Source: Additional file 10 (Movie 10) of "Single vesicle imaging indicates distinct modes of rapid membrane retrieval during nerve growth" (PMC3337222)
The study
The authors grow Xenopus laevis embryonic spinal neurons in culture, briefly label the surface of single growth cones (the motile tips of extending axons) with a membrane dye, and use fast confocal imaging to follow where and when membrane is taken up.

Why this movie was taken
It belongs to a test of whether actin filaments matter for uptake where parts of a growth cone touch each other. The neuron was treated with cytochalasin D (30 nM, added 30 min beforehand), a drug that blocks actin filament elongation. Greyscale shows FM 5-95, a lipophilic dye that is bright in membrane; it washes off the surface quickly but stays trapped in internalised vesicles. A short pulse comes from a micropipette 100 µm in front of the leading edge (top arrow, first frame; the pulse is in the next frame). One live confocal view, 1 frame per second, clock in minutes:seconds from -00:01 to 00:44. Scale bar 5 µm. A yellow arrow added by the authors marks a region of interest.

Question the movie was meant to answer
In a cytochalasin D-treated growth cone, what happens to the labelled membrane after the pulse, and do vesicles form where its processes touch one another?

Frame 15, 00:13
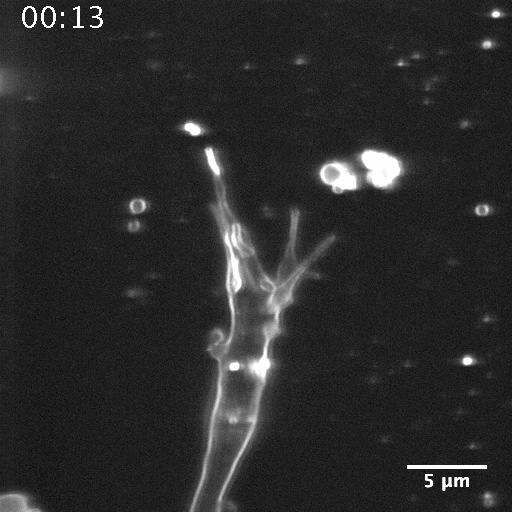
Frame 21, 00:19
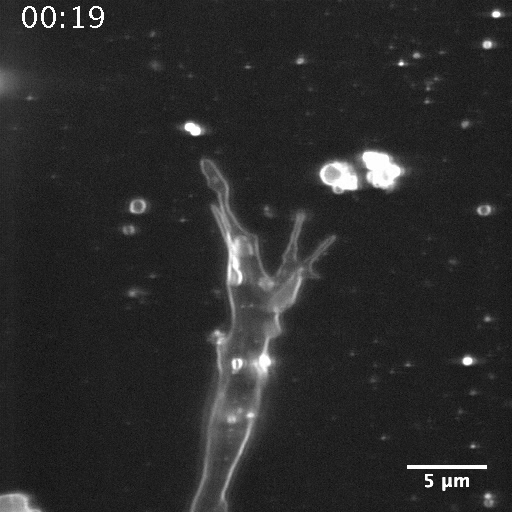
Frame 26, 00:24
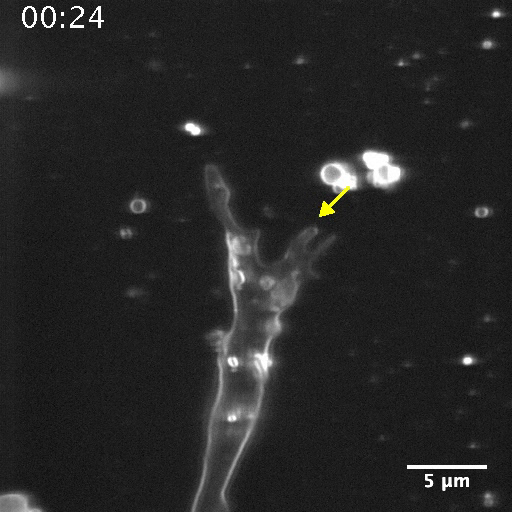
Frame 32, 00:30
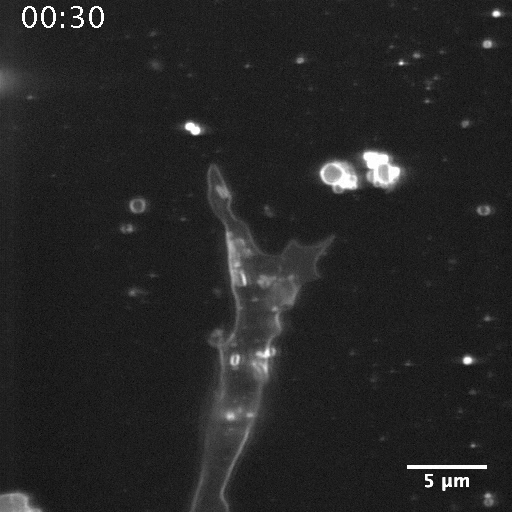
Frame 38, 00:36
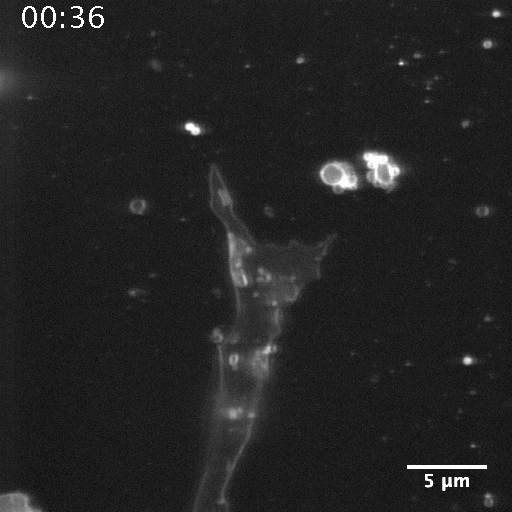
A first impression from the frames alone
The left contact seam appears to shorten and round up from a long narrow loop through a bar to a ring. Frames: at 00:13-00:19 the contact holds a bright, elongated loop with a rounded rear end; by 00:23-00:31 a shorter sharp-edged bar lies at its rear; by about 00:39 a ring nearly 1 µm wide sits there and persists to the end. Inference: these may be stages of one slow process in which membrane apposed between two processes is cut off as a flat or tubular compartment that relaxes to a sphere. It would take tens of seconds, against about two seconds for bright bodies at a filopodial contact in an untreated cone of this study. If so, low-dose cytochalasin may slow contact uptake rather than abolish it, and a short movie could miss it. A flat compartment turning from edge-on to face-on would look similar.

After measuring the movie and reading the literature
One membrane fold shortens and rounds, uptake unproven
In one drug-treated nerve tip, a dyed membrane fold between two processes loses its front part and ends as a small ring that is one continuous structure with it, but the movie cannot show whether the membrane was taken into the cell or whether the drug slowed this.

The reader proposed that a bright seam between two left processes of a cytochalasin-treated growth cone becomes a bar and then a ring, as membrane trapped at the contact is slowly cut off. What would decide this cannot be tested here: there is no quencher, second dye pulse or z-stack, the start of contact is unseen, and this is the only treated movie (1 of 1).

The sequence is partly real. Bar and ring wall are one structure, followed in 33 of 33 frames from 00:12 to 00:44. The seam falls from 2-3 µm to about 1 µm near 00:22-00:23. A dip between its front and rear is absent in 10 of 10 frames to 00:21 and present in 23 of 23 afterwards; the front persists as a separate spot. Saturation, heavy at first and ending in the same period, may hide an earlier dip. Late on, the wall shortens from about 0.8 to 0.6 µm.

One of my own measurements must be withdrawn. I had said the body keeps a constant width. That distance began at the cell edge, and a new profile test finds the body's left side inseparable from that edge in 24 of 33 frames. A distinct left wall is weak at 5 early frames and steady only at the last four, where the walls are about 0.5 µm apart. The test resolved another vacuole in 8 of 8 frames. A late separate ring is therefore supported. A dark gap is seen earlier in 30 of 33 frames, but may be cytoplasm rather than lumen. Tilt or focus is also harder to exclude: the body brightens about 30% near the end without new dye.

Ordinary explanations remain better. The seam is bright as soon as dye arrives. The authors describe vacuoles that stay open to the surface, 12 of 12 relabelled by a second pulse, and filopodial-base tubules that constrict to round endosomes within one to two minutes in untreated cones. This body lacks the tubules' rapid rearward travel, which favours a vacuole or fold, about 55%. In 1 of 5 untreated movies a bright mass becomes a hollow body over about 15 s, though elongating rather than rounding. So slowing by the drug is unsupported, on thin evidence.

Dye retention, 0.77, exceeds surface regions (0.27-0.72), which favours sealing or a narrow neck; one other vacuole kept 0.83. Sealing stays possible. Only this one body's shape change is new.

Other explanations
(a) Slow scission to a rounded compartment: for, valley forms at f24-26, wall shortens, a separate ring is resolved at f43-46, retention 0.77. Against or missing: no quencher, onset unseen, one other vacuole retains 0.83, and body brightness is not purely dye loss. About 15%; that cytochalasin slowed it, less, because no timing control exists and untreated S6 changes over about 15 s too (n=1).
(b) A peripheral endocytic tubule: Figure 9A shows an immediately labelled bright tubule at a filopodial base lasting to 0:25; tubules are 1.1-7.8 µm and in untreated cones fuse and constrict to round endosomes within one to two minutes. Against: those move rearward at 10 µm/min, this body barely moves (about 1.5 µm/min, sideways). About 12%.
(c) Tilt, rotation or focus: explains the f42-44 brightening and could reveal the ring late; my former width argument against it is withdrawn. About 13%.
(d) Only saturation ending: explains part of the shortening, not the late wall change. About 4%.
(e) Different bodies: contradicted for the wall by the unbroken track. About 1%.

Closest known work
PMC3337222 (source, opened): nearest. Same cells and dye; it describes surface-connected vacuoles and tubules that constrict into round endosomes within one to two minutes. Left as new: only the frame-by-frame shape change of one unmarked body in one treated cone. PMC8355319 (opened, passages): most macropinosomes form by ruffle collision and become spherical before detaching; macrophages, not growth cones. PMC11542918 (opened, passages): latrunculin gives about 1 µm invaginations that pinch off within an hour in suspended epithelial cells; adherent cells did not form giant vacuoles. PMC8203412 (opened; only abstract and metadata returned): premacropinosomes become tubules after Rac1 switching. Dailey and Bridgman is known only as cited in the source.

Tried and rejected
Edge-to-wall distance as vacuole width: rejected by a check. Single-threshold shape tracking: jumps from 2.56 to 0.81 µm at f25-26, and merges saturated regions. One-edge normalisation giving body/edge 6.8: rejected because that edge fades more than other surfaces. Angular brightness as proof of polarisation or optics: side/top 1.01-1.47 in two vacuoles of this cone, 1.36-1.64 in S8, 1.17-1.62 in debris rings; too variable to assign a cause. S6 area counts merge neighbouring membrane and were not used. Literature searches found no growth-cone match beyond the source.

